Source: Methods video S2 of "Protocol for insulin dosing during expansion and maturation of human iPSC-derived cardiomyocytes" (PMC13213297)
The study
A laboratory protocol for turning human induced pluripotent stem cells into cardiomyocytes (hiPSC-CMs), purifying, replating and freezing them, then directing them towards expansion or maturation by changing insulin dose and Wnt/β-catenin activation.

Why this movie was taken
It is a visual reference for the replating step. Differentiated cells are detached with TrypLE, spun down, resuspended in medium containing B-27 with insulin and the ROCK inhibitor Y-27632, plated on Matrigel, and left at least 24 h to attach. The density advised for later maturation is about 100,000 cells per cm2. The frames show one circular microscope field in transmitted light, with no fluorescent marker, label, clock or scale bar. The exact cell line (the paper uses SCVI-111, -114 and -273), time after replating, magnification and frame rate are not stated. 277 frames.

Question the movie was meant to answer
What do the cells look like after replating, how are they arranged on the plate, and what movement, if any, do they show?

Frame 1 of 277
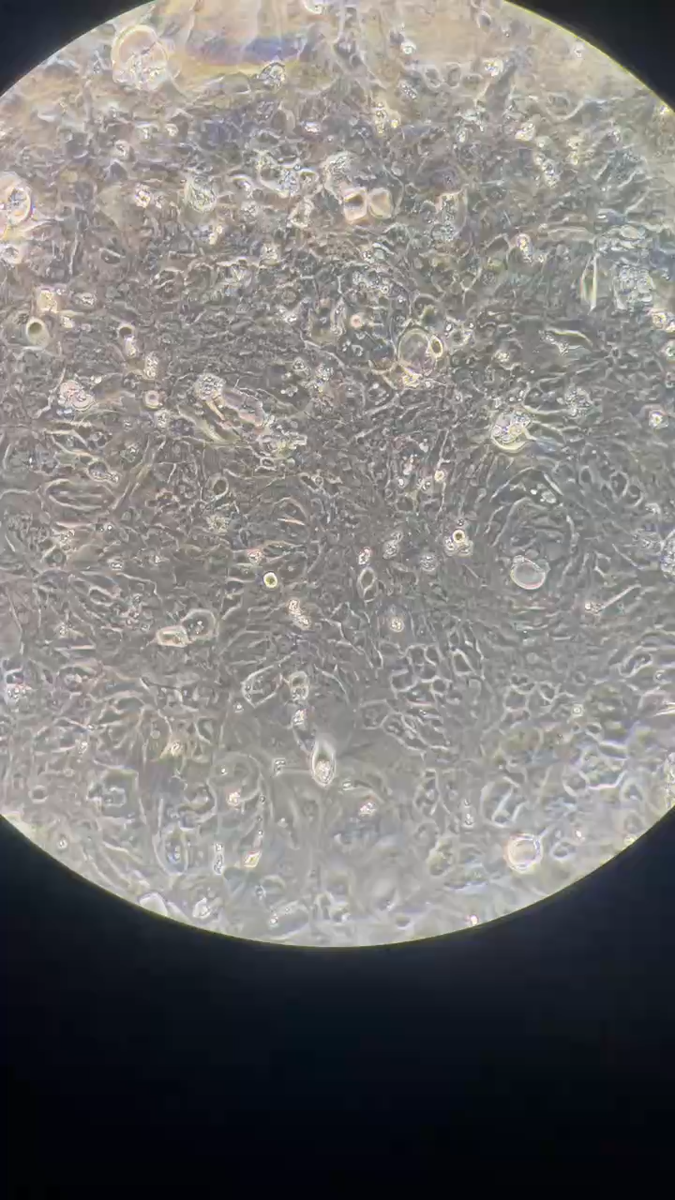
These human iPSC-derived cardiomyocytes have rebuilt a nearly continuous sheet after enzymatic dispersal. TrypLE cut their attachments to matrix and neighbours; on Matrigel, integrins let them grip and spread again, while the ROCK inhibitor limits the actomyosin-driven blebbing and death that dissociation triggers. Insulin in B-27 supports survival and growth through PI3K–Akt.

From other work, such cells fire spontaneously: calcium enters through L-type channels, triggers further release from the sarcoplasmic reticulum, and makes sarcomeres shorten. Reformed cadherin junctions transmit force and gap junctions pass current, so a well-coupled sheet beats together. The movie tests whether that activity has returned, and whether it is shared across the sheet or confined to patches.

Most cells are already flat and spread, their refractile borders outlining polygonal cells in some areas and elongated, aligned or curving groups in others, so attachment is well advanced. Rounded, phase-bright cells and granular clumps lie among or on the sheet; these are probably poorly attached or dying cells and debris left from replating, though a few round cells could be dividing. Shape alone cannot separate cardiomyocytes from residual stromal-like cells, and one still frame cannot show beating or electrical coupling.

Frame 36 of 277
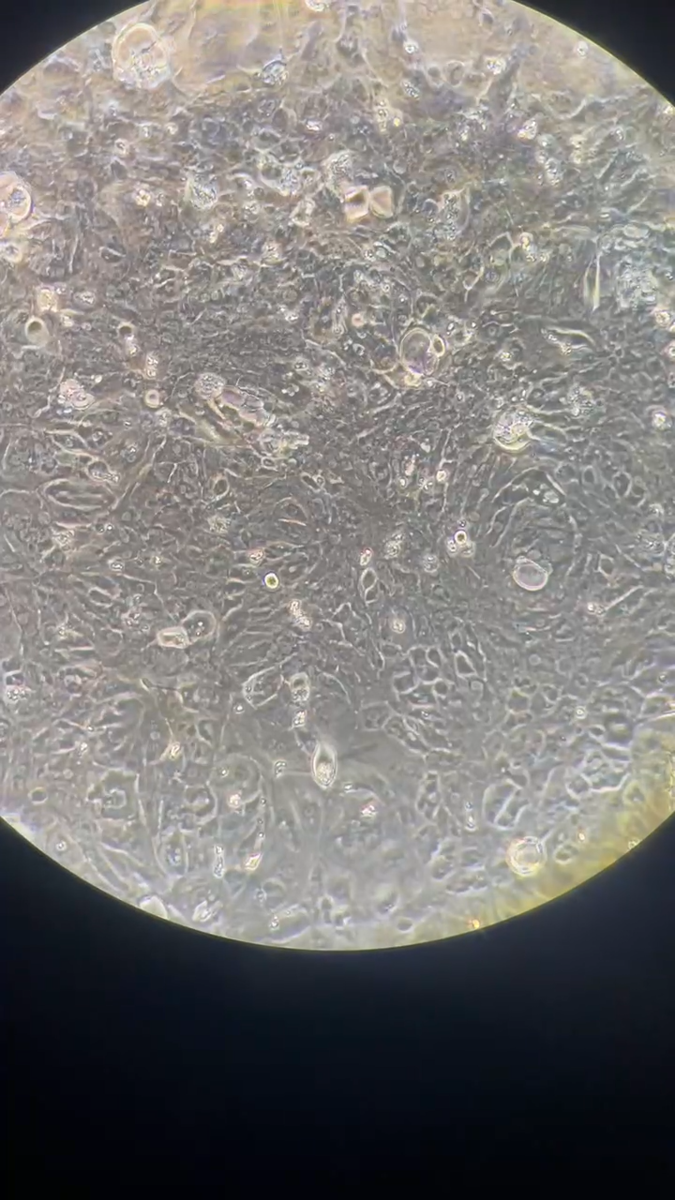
The sheet is beating. As this stretch opens, cells across most of the field are still displaced, and they settle back to rest together by about frame 11. They lie still for roughly 19 frames, then from about frame 30 neighbouring cells are pulled in different directions within a frame or two, too fast for migration or spreading. Calcium-triggered sarcomere shortening is the likely cause, because force generated in some cells drags and stretches those joined to them.

The shifts are tiny, mostly under a thousandth of the field's width and a few times that at the liveliest sites, so they are easily missed by eye. The camera image also changes size slightly around frames 23–32, but that moves everything in proportion, whereas the beat moves adjacent cells differently. The yellowish tint spreading in from the edge is optical, not a cell response.

The polygonal group and the curved, aligned cells keep the same neighbours throughout, so their contacts hold under load. Movement alone does not separate cells that contract from cells that are only pulled.

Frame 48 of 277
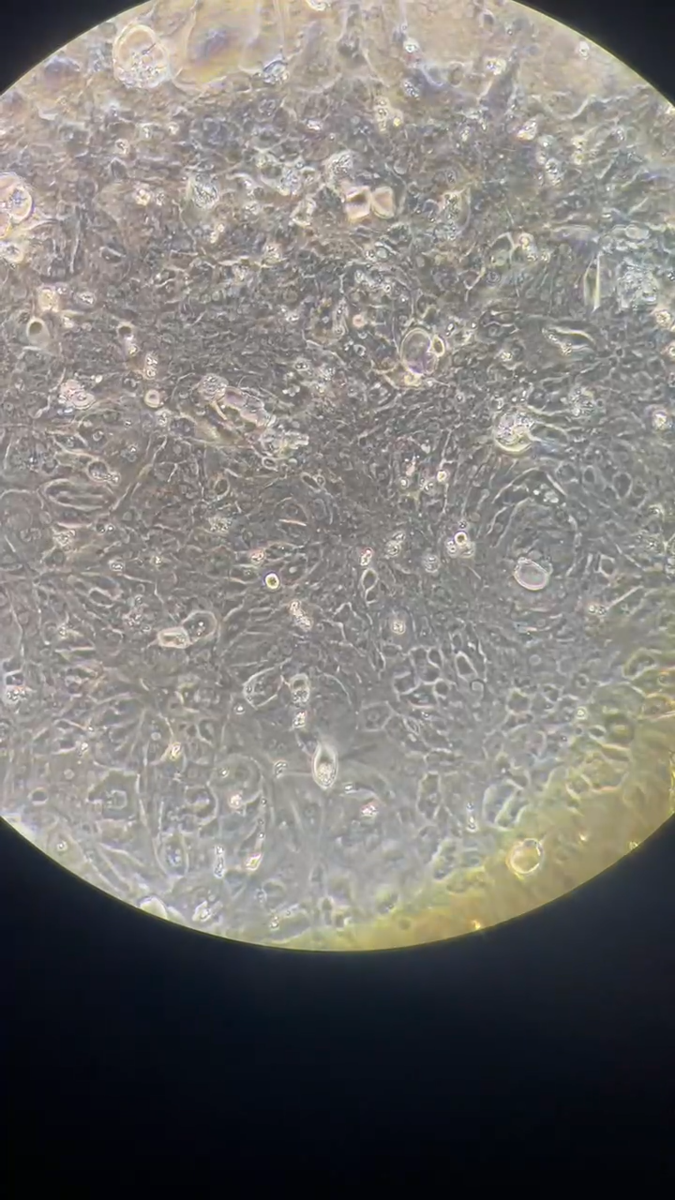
The second beat finishes in this interval. Cells are displaced throughout frames 36–41, then the sheet relaxes by about frame 45 and lies still to frame 48, so this contraction has lasted about 14 frames since its onset near frame 30, just under half a second at 30 frames per second.

The beat has two parts. At several sites, including the cells beside the rounded body in the curved group, the tissue jerks one way at onset and is then drawn the opposite way before it recovers. In another hiPSC-CM sheet, one electrical excitation evoked contractions after varying delays and with fast and slow phases (PMC7511828); here, neighbouring groups that shorten at slightly different times could probably pull on the same cells in turn.

The polygonal group and the refractile, spindle-shaped cell shift much less than those sites, yet more than at rest. They could be weaker myocytes, more firmly held by the matrix, or non-myocytes moved by neighbours. The tinted zone widening from the rim crosses cells and gaps alike, so it is a shift in the light, not part of the beat.

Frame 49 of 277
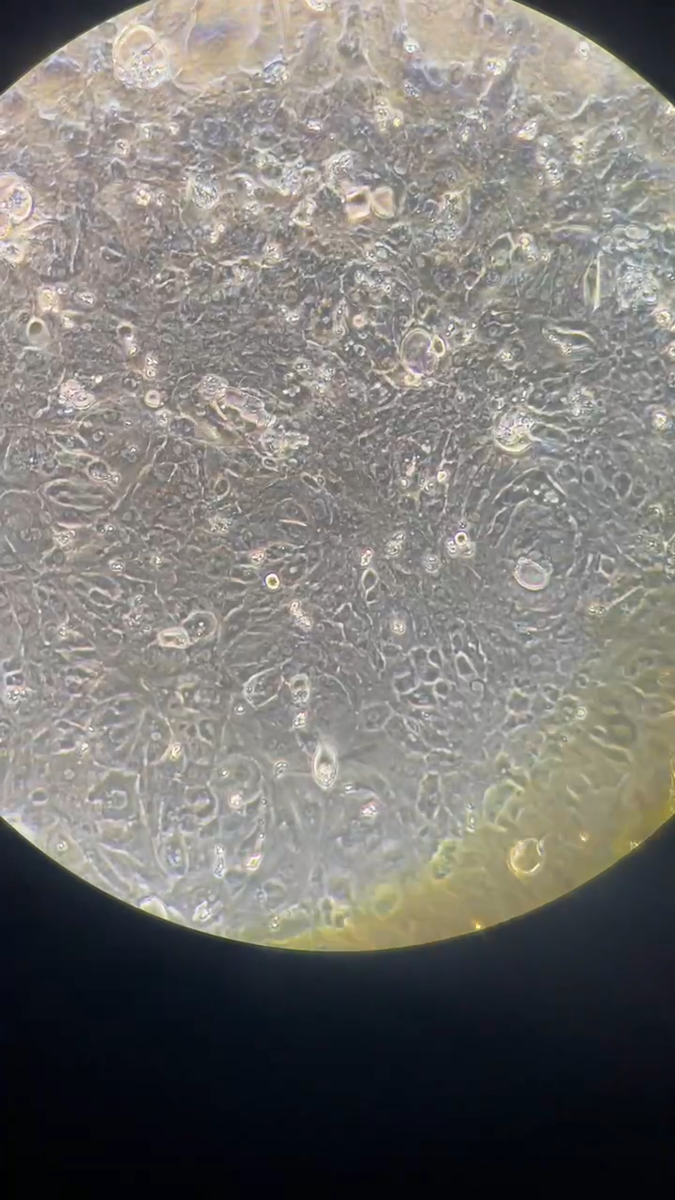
The sheet is between beats in this single-frame step, its cells back at their resting positions. The polygonal cells keep their shared borders, and the spindle-shaped cell and the rounded, refractile cell near the rim hold their places and shapes. Thin cells close to the rim seem to lose their outlines, but this is phase contrast failing as the tinted zone advances, not cells detaching or retracting: the borders fade in place, without recoil or new gaps.

The advancing front could be mistaken for an excitation wave, but no dye reports voltage or calcium here, and it spreads while the sheet rests. Excitation in coupled myocytes should be followed closely by shortening, and the contraction already seen began across the field within a frame or two rather than sweeping in behind a visible front. The tint therefore has nothing to do with the beat.

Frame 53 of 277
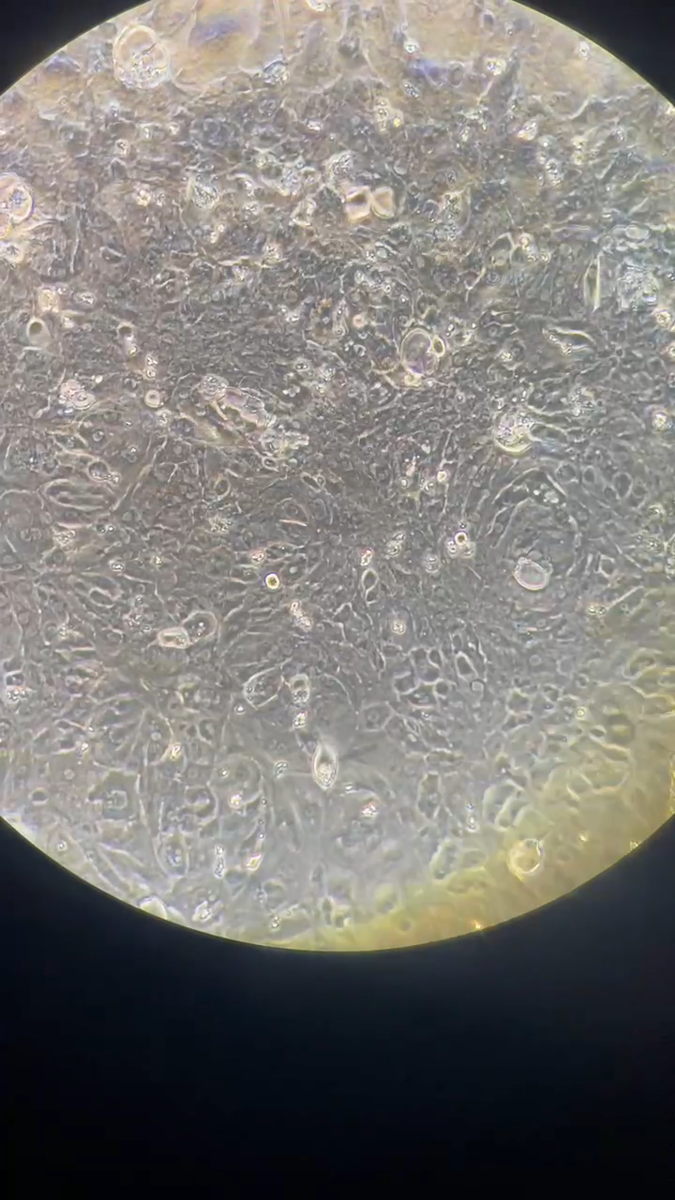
The sheet is still resting between beats. The polygonal cells, the spindle-shaped cell and the large rounded cell near the rim stay in register with their neighbours, with no local shortening or recoil. The thin cells beside the rim, which had seemed to fade, show clearer borders again in the same places as the tinted zone draws back, mostly in the last frame. This supports the earlier reading that they never detached: a retracted cell would need much longer to spread again, whereas optical contrast can return at once.

These marginal cells look broad, flat and joined by continuous borders, so the sheet probably extends to the edge of the field with its matrix adhesions intact. The retreat also weakens any reading of the tint as an excitation wave, because it advanced and reversed entirely within the pause, with no accompanying twitch.

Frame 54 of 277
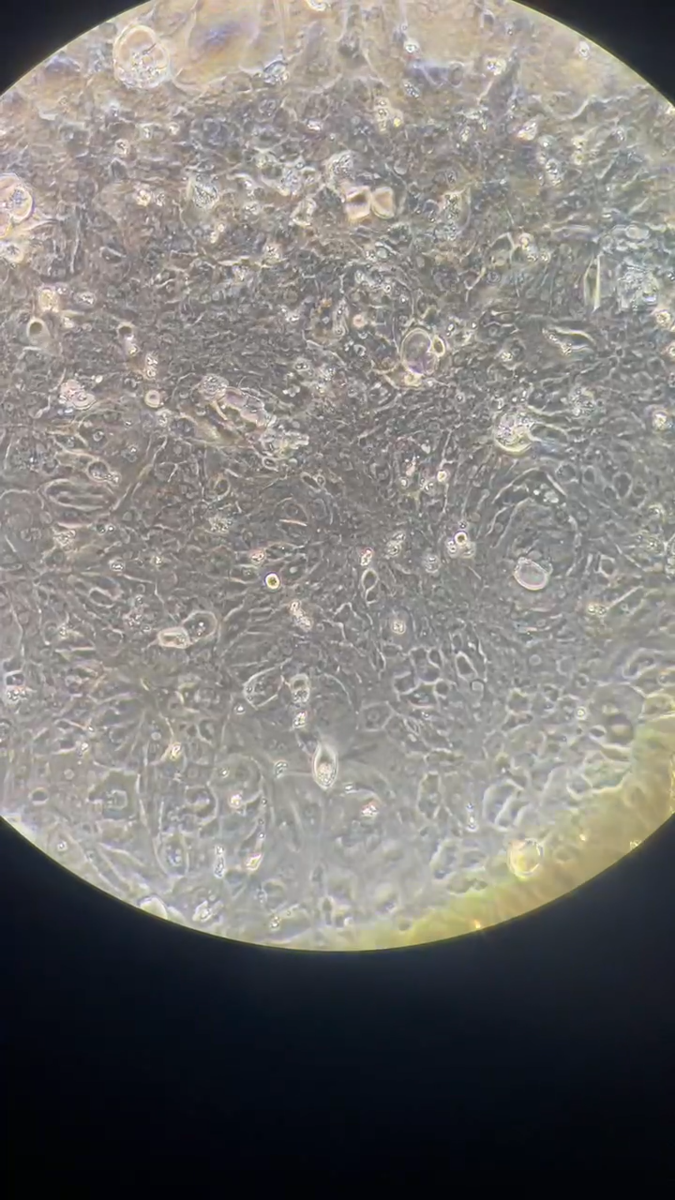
The sheet stays at rest between beats through this single-frame step. The polygonal group, the spindle-shaped cell and the large rounded cell near the rim keep their positions and outlines. More marginal cells regain crisp borders as the tinted zone draws back further, which adds to the evidence that they stayed attached throughout.

These newly clear cells look broader and flatter than the tightly packed cells toward the middle of the field. Their spacing probably reflects uneven seeding: where fewer cells settled, each had more Matrigel to spread over. They could also be residual stromal-like cells, which often spread widely in other hiPSC-CM cultures, and shape alone cannot decide.

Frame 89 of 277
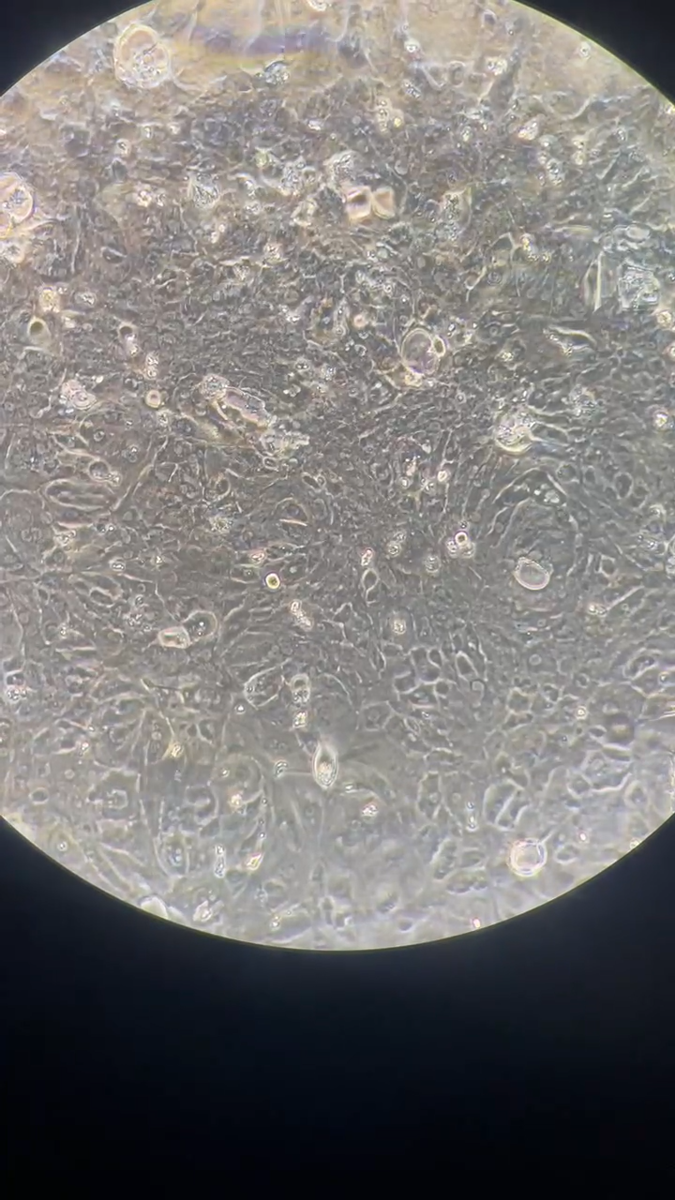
The sheet beats again: cells across the field are pulled out of place at about frame 64, held displaced with a brief partial return, and relax by about frame 77, then rest to frame 89. This beat begins about 34 frames after the last one and has the same shape, so a regular pacemaker is driving the tissue. At 30 frames per second that spacing would be about 1.1 seconds, or 54 beats a minute, close to the mean of about 58 reported for another hiPSC-CM monolayer (PMC12646587); the true frame rate is unknown.

Most of the cells that move start within a frame or two of one another. In other hiPSC-CM sheets excitation travels at about 0.2 metres per second (PMC7511828), crossing a millimetre in about 5 milliseconds, so gap-junction coupling would look simultaneous here. This fits one coupled sheet better than separately beating patches, though no electrical signal is recorded.

The tint has gone, and the marginal cells show broad, continuous borders with no fresh gaps, which confirms that they had not detached. The large rounded cell near the rim neither blebs nor drifts but shifts slightly with the beat, so it is mechanically linked to the sheet.

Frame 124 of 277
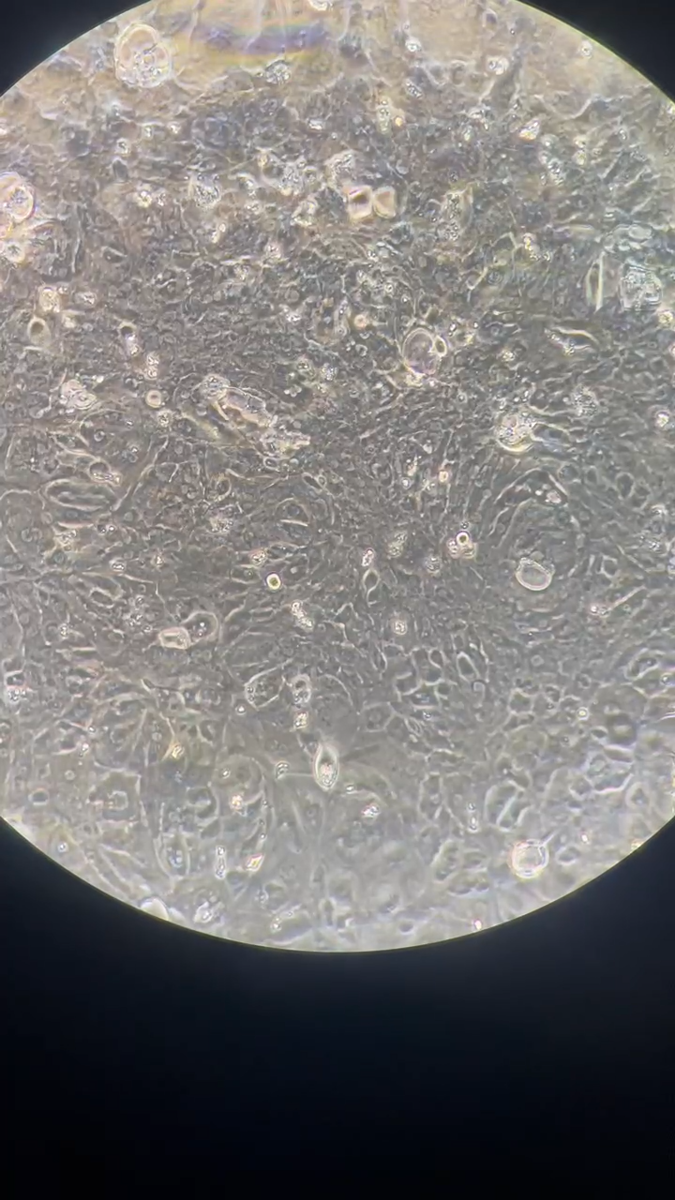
The sheet rests, then beats once more: displacement rises across the field at about frames 97–98 and is gone by about frame 111. The spacing is again about 33–34 frames, so the rhythm is steady over the four beats seen so far, the first already under way when filming began.

The same cells move by nearly the same amount and in the same directions each time. Near the large granular rounded body at the far rim, cells move outward at onset and then inward; those encircling the rounded body in the curved group are also jerked one way and drawn back the other. Movement is strongest toward that far half of the field and weakest around the spindle-shaped cell. Such repeatability points to fixed contractile groups with stable attachments, each pulling along its own axis, rather than the single shared direction expected of well-aligned muscle.

The large rounded cell near the rim neither blebs nor spreads, though it moves with each beat. The polygonal cells keep their shared borders and shift only slightly, so the strength of contraction, or stiffness of attachment, varies across the sheet.

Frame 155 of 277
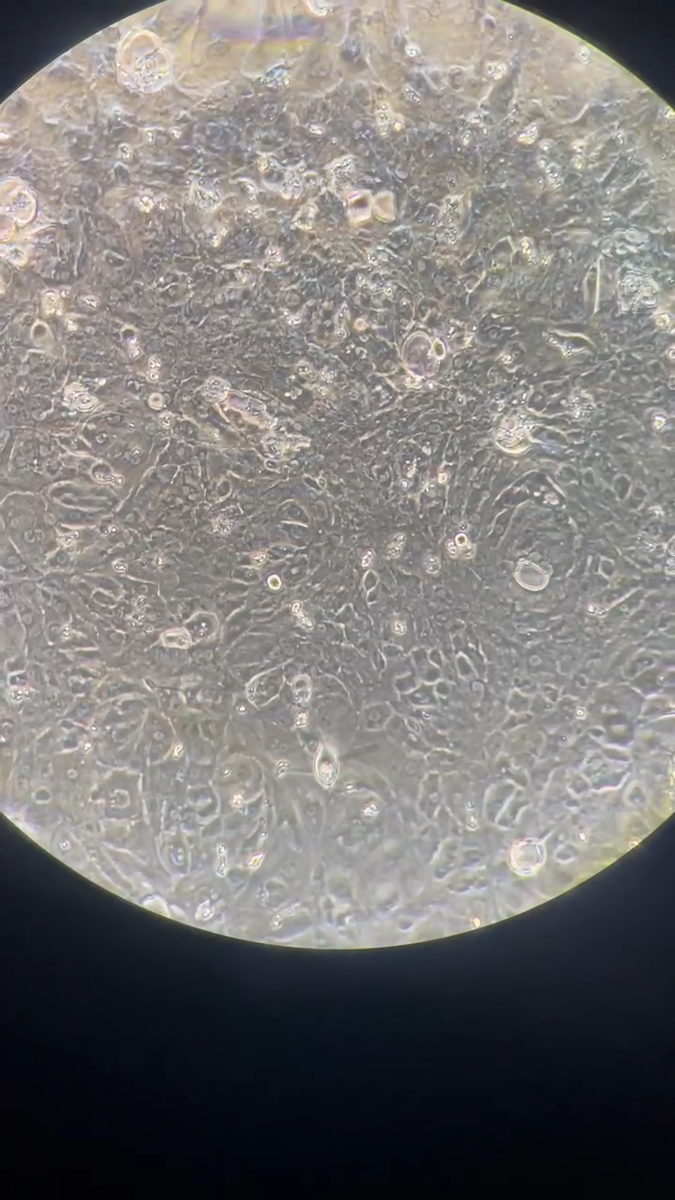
The sheet beats again between about frames 131 and 144, with the same two-part movement, and then rests to frame 155. Near the curved group's rounded body, cells are drawn aside and recoil while keeping their neighbours, so junctions and matrix adhesions carry the load without visible slipping. The polygonal group keeps its arrangement and the spindle-shaped cell its tapered ends; both shift only slightly.

Around frames 150–155 the whole image changes scale, the edge of the field included. That is the camera, and it falls in the pause after the beat. A faint tint at the rim again leaves the cell borders in place.

The beating speaks to excitation and contraction only. In other cultures, spreading, migration and junction rebuilding take minutes to hours, so the sheet could be remodelling without showing it. Likewise, the large rounded cell's unchanged outline cannot separate a dividing cell from a poorly attached one, because mitosis usually lasts around an hour.

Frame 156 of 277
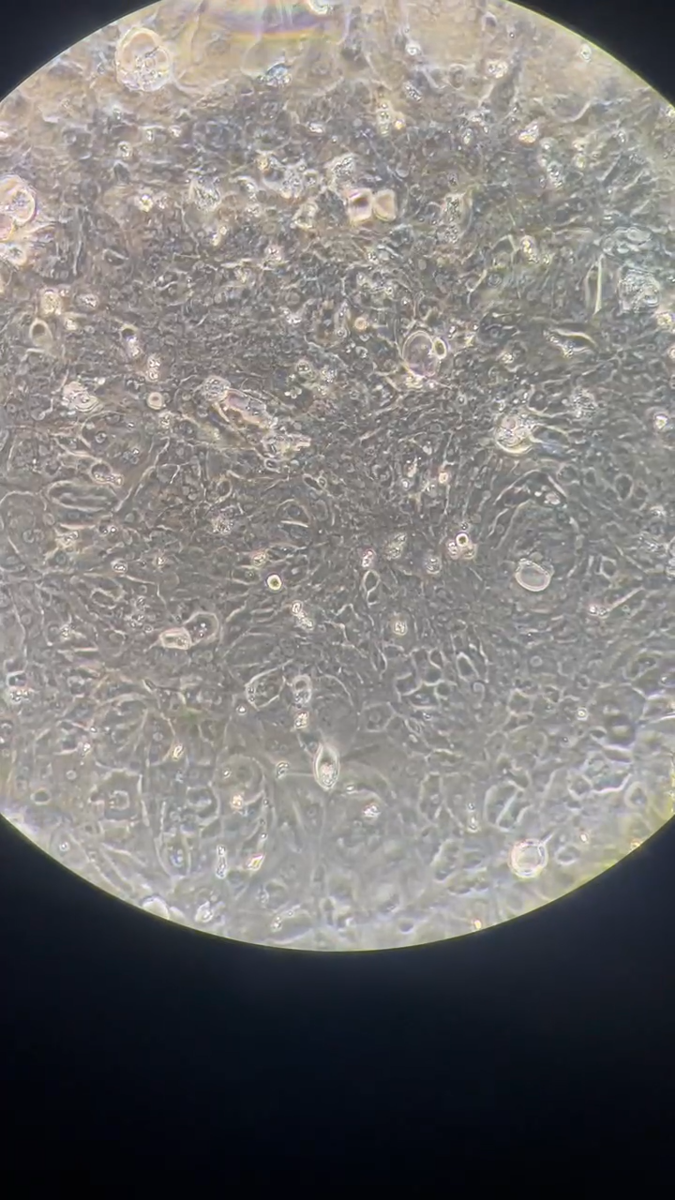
The sheet is between beats in this single-frame step. The cells near the lower rim and those near the opposite rim seem to move very slightly apart, but the field edge moves with them and neighbouring cells keep their relative spacing. This fits a small change in camera distance or focus rather than relaxation of a stretched sheet, which the beats have shown moves neighbours in different directions.

The large rounded cell near the rim has a thin, straight strand reaching toward the neighbouring sheet, unchanged between the two frames. It is probably a slender process or retraction fibre left attached while the cell body is rounded, which would support the earlier idea that this cell is tethered. It does not settle the cell's fate, because in other cultures dividing cells keep such fibres when they round up, and weakly spread or detaching cells can have them too.

